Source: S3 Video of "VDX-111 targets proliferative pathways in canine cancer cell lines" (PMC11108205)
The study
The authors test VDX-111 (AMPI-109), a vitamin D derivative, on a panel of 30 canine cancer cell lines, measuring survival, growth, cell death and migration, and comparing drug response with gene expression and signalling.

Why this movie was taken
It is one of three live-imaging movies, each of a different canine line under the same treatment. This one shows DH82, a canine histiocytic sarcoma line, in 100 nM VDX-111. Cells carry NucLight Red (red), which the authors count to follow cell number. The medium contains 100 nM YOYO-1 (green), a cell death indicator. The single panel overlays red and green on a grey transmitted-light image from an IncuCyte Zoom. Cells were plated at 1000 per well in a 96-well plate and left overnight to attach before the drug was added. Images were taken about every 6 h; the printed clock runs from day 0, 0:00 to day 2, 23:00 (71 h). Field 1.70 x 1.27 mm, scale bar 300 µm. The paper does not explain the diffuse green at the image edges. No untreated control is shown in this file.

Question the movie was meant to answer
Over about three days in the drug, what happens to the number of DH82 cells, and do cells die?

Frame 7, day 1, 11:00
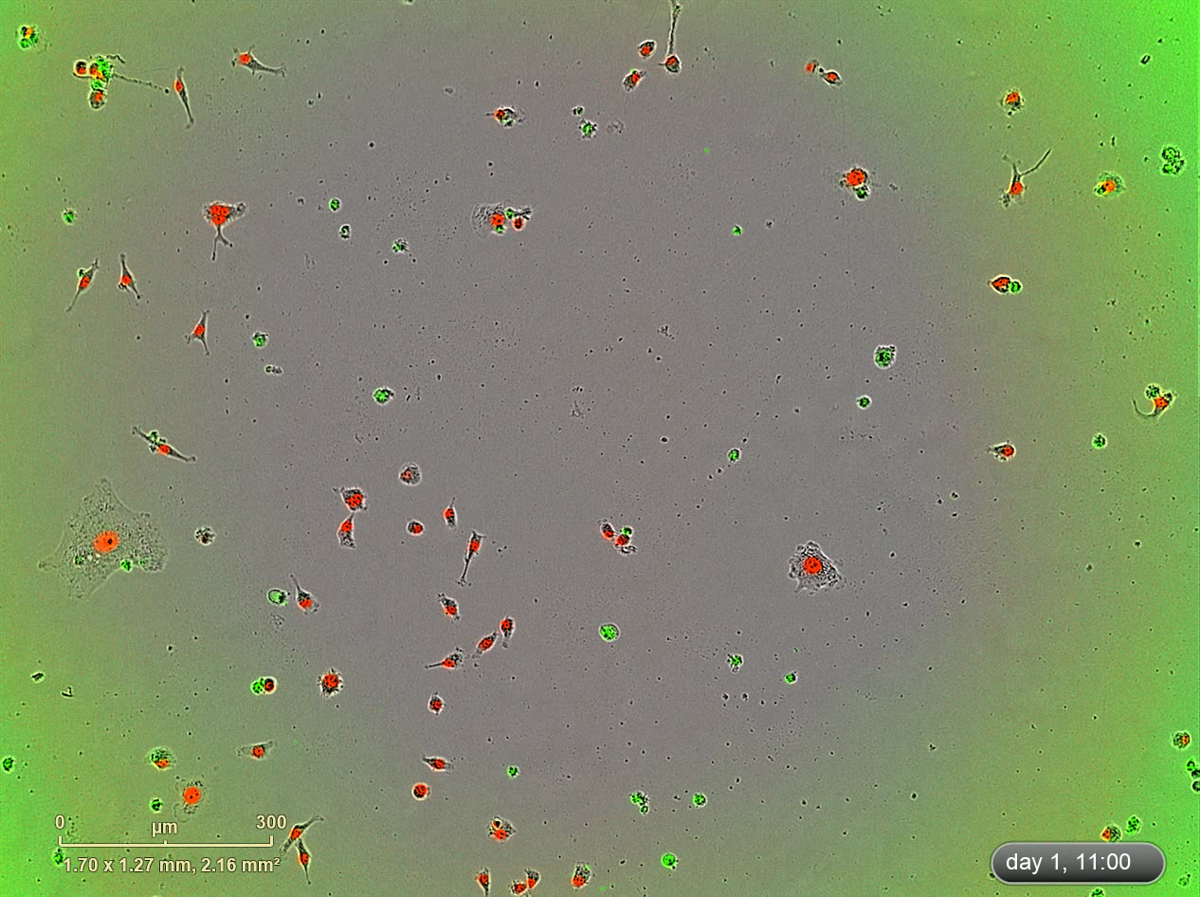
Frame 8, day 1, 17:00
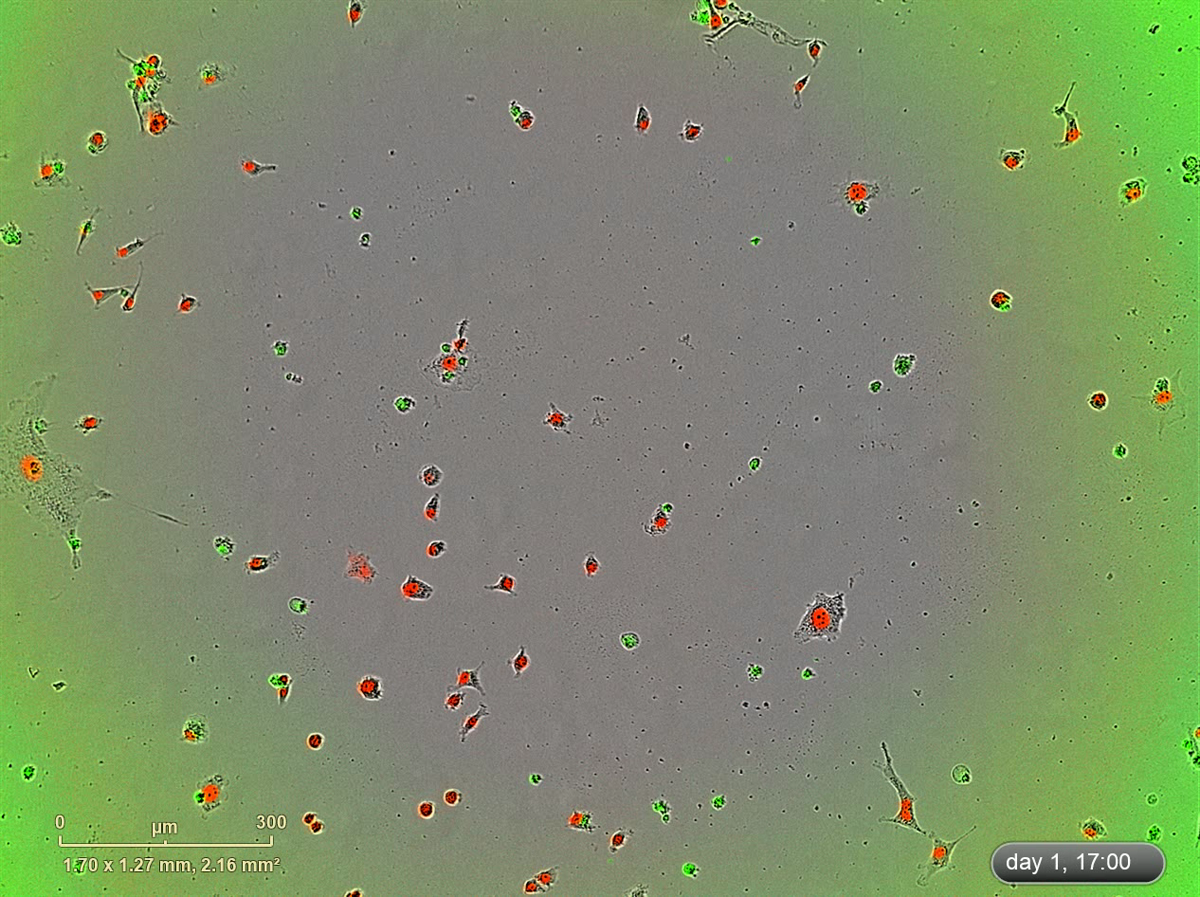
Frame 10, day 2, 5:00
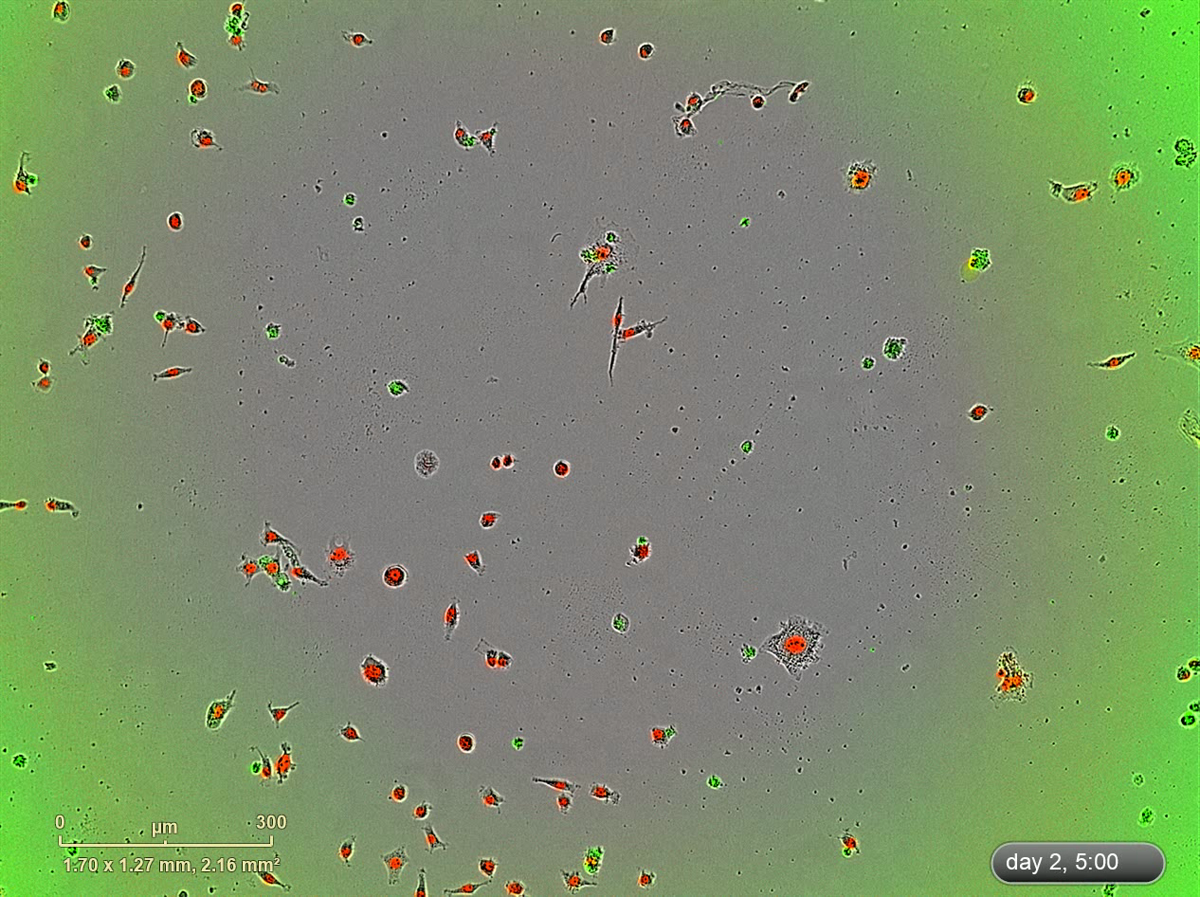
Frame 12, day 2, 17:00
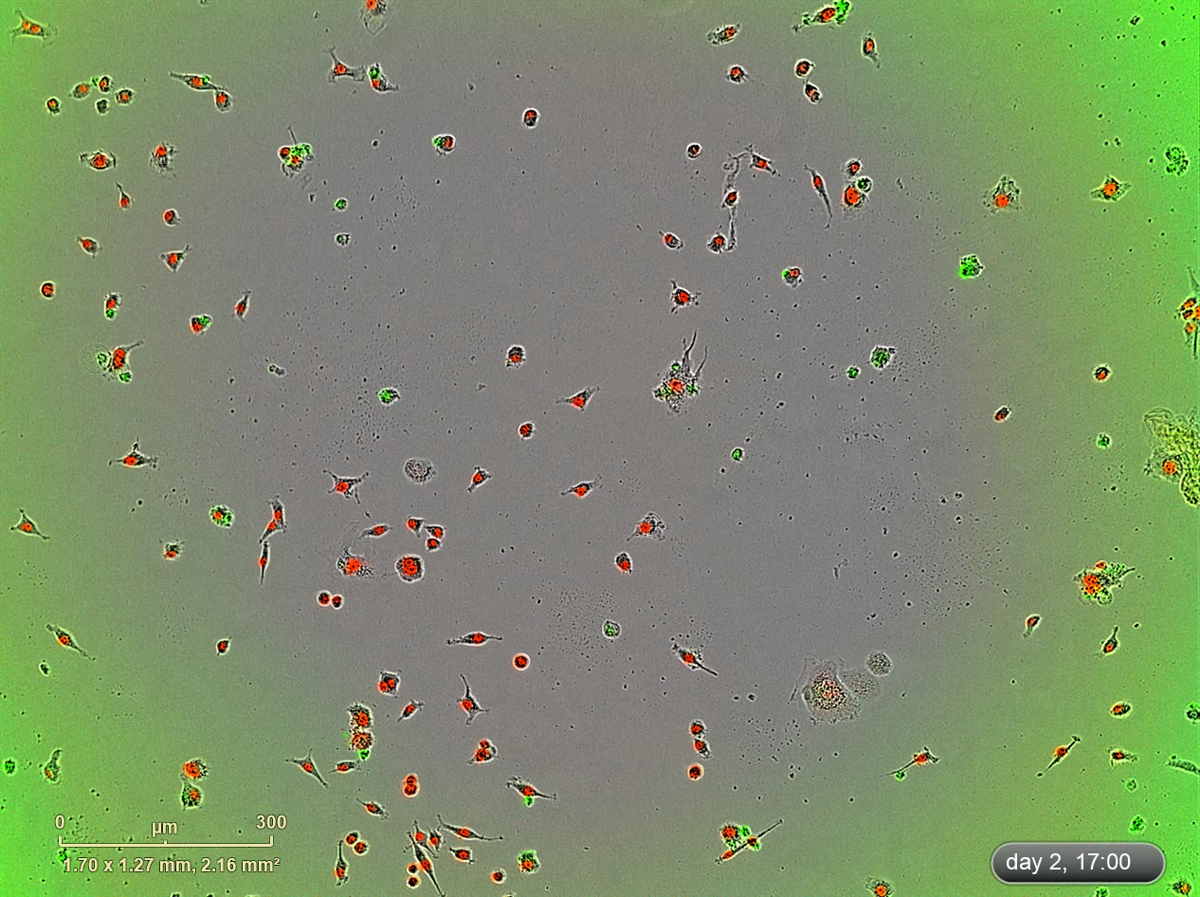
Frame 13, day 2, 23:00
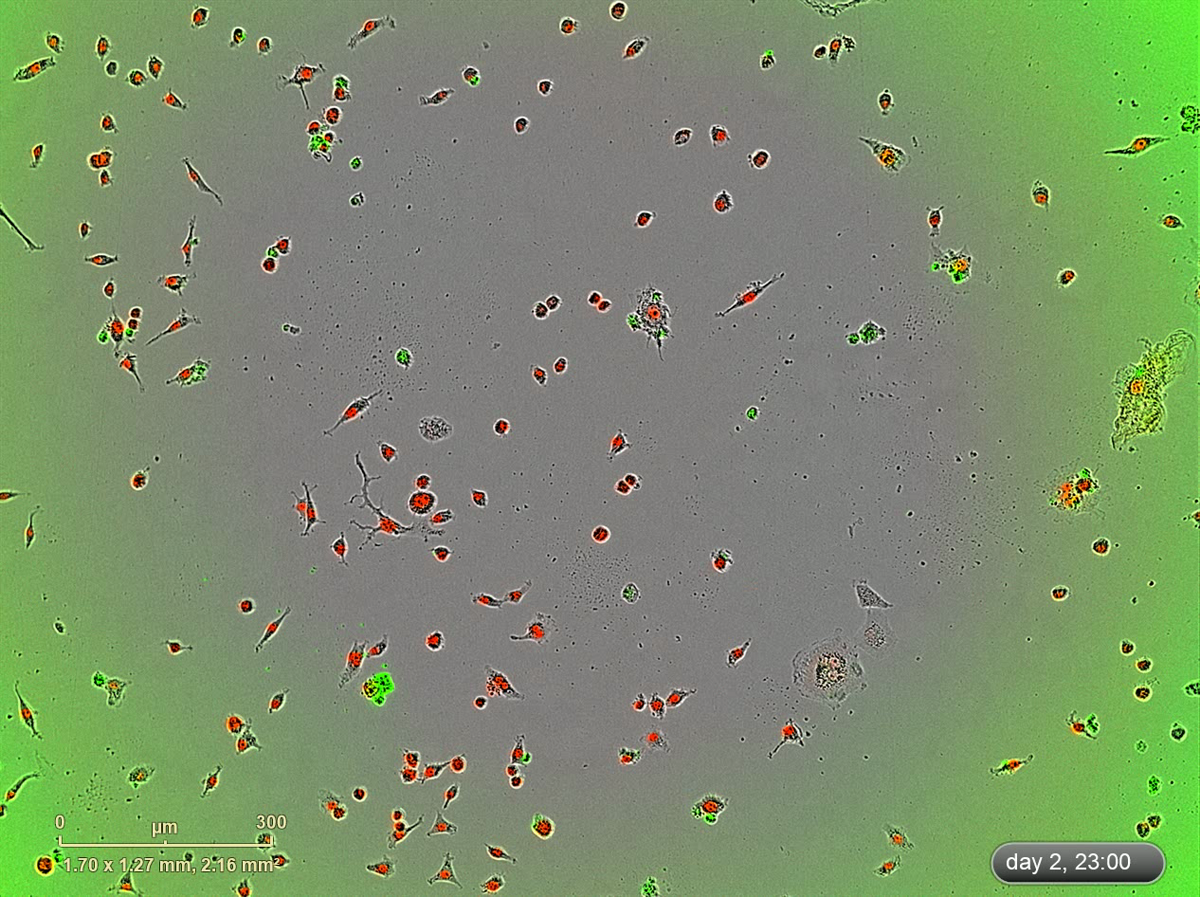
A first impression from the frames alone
A giant cell rounds, then reflattens with scattered NucLight beside two near-anucleate, YOYO-1-negative bodies. Frames: at about 59 h one sphere far larger than its neighbours holds NucLight throughout. By 65 h a broad flat cell with dim, speckled NucLight lies there, next to a body with almost no label. By 71 h one companion is angular and another thinly spread, and none shows YOYO-1. Knowledge: multipolar division, mitotic slippage or failed cytokinesis in polyploid cells can leave micronucleated cells and cytoplasts. Inference: an abnormal division produced living cytoplasts. Identity across 6 h gaps is not certain, and dying blebs are an alternative.

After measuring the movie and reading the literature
Giant cancer cell divides abnormally beside two near-unlabelled bodies
One very large dog cancer cell, followed at six-hour steps, rounds up as if to divide, and six hours later a flat cell with scattered nuclear label and two almost unlabelled bodies lie in its place, which suggests a faulty division, although neither DNA nor a drug-free control was imaged.

The tests that would decide this could not be run: there is no DNA stain, no membrane marker, nothing between the 6 h steps and no vehicle movie. What follows is one event, in one cell, in one of three movies.

Seen. A DH82 cell larger than its neighbours can be followed by eye from the first frame. Its nucleus covers 289 px then, about twice the median, and 382-438 px by frames 9-10. At 59 h it is a bright-edged sphere about 40 um across with red throughout, the largest red object in the field. By 65 h a flat cell with dim, speckled red lies close by, touching two smaller bodies; by 71 h one body is angular and the other thinly spread. All four measurements of the bodies show faint red above blank, about 2-3% of the earlier nucleus. YOYO-1 is at background in three of four and just above the 99th percentile in one, against 41-65 in dead cells. The last frame is a duplicate, so the bodies are seen twice only.

Inferred. Dispersal of a nuclear reporter in a round cell fits mitosis. Re-spreading with scattered label, beside two bodies that were not near it 6 h earlier, fits an abnormal exit with cytoplasm pinched off. Several results limit this. The reporter shows nuclear import, not DNA, and the parent is dim too, so small leaky nuclei in the bodies are not excluded; one body has a faint central spot. One dim live cell in this movie and three unlabelled bodies in the CTAC movie exist with no giant division seen, so migration of such cells remains possible. Blebbing death fits poorly, but only one later time point was recorded. I put chromatin-poor bodies at about 50% and some abnormal mitotic exit at about 75%.

Drug. The cell was already large at the start, but its nucleus grew during treatment. The paper's flow cytometry gives >G2 DNA in 23.3% of ethanol-treated DH82, 18.0% at 100 nM and 7.4% at 1 uM, single histograms without replicates. That does not favour a drug effect and does not exclude one here.

Known or new. The source paper plots counts (Fig 2C) and DNA content, and does not describe this. The nearest paper opened, PMC11711630, already reports asymmetric cytokinesis of hyper-polyploid cells with buds holding little or no DNA; micronucleated exit from failed giant-cell mitosis is also reported. What is left is a single possible canine example whose bodies spread. Imaging DNA and membrane every few minutes, with vehicle, would settle it.

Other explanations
1. Multipolar division into three cells that all hold some DNA, with reporter poorly re-imported (about 25%). For: 4 of 4 body measurements carry faint red, one has a central spot, the parent is dim too. Against: very unequal label. Not separable without a DNA stain.
2. Low-NucLight cells that migrated in (about 12%). For: 1 dim cell in S3, 3 unlabelled bodies in S2; the giant itself moved ~115 um in 6 h. Against: none is visible near frame 11, and two would have to arrive together and lie in contact.
3. Dying cell with blebs (about 6%). For: speckled, falling red; 1 of 4 YOYO-1 readings is marginal; only one later time point. Against: other readings at background against 41-65 in dead cells; the cell re-spreads and the bodies flatten.
4. Mistaken identity across a 6 h gap (about 5%). Against: no other giant is near.
5. Rounding without mitosis, or focus artefact (about 2%). Against: red fills the sphere and stays dispersed after re-spreading while neighbouring nuclei remain bright.

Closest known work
PMC11711630 (opened for passages), nearest: Aurora B inhibition; large polyploid mitotic cells and 'asymmetric cytokinesis observed in the time lapse sequences including the formation of small buds that contain little or no DNA'. Same: large mitotic cell, unequal cytokinesis, DNA-poor bodies. Differs: human C33A/CaSki cells, a drug that directly blocks cytokinesis, DNA stained; bud fate not given in the passages read. Left as new: one possible example in a canine histiocytic line, with bodies that change shape and stay attached for one interval.
PMC9957731 (opened): restitution multipolar endomitosis with pleomorphic nuclei and micronuclei. Same: nuclear outcome. Differs: no anucleate companions in the passages returned.
PMC5177773 (opened): giant cells divide by multipolar mitosis, budding and cytofission. Differs: buds carry nuclei.
PMC2289843 (opened): near-random chromosome segregation in multipolar mitoses. Differs: no anucleate daughters in the passages read.
PMC6721694 (opened): multipolar division of polyploid cells; no match for anucleate terms.
PMC13672370 (opened): nuclear deformation after mitotic slippage; no cytoplasts from tumour cells in the passages read.
PMC12341899, PMC7500557 (abstracts only): artificially enucleated cells; migration without a nucleus is considered possible.
The DH82 search returned mostly virus studies, none on this event.

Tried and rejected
Automatic search for unlabelled bodies in all three movies: swamped by debris and faded dead cells, so its counts were not used. It recovered the large dim cell and the second dim cell in S3, but fails in crowded S1 and did not bring out the S2 bodies found by eye, so it cannot show absence.
Conservation of total red across the division: rejected, because the overlay is clipped and scaled.
A second giant mitosis: 0 caught. The large cell at left keeps one round nucleus to frame 8, then is lost near the edge; large cells at right have several red lobes but no rounding was seen.
YOYO-1 exclusion as proof of no DNA: rejected, since intact cells exclude it.
Drug causation: untestable here.
Correction to my first report: the nucleus is third-largest in frames 9 and 10, and it grew during treatment.

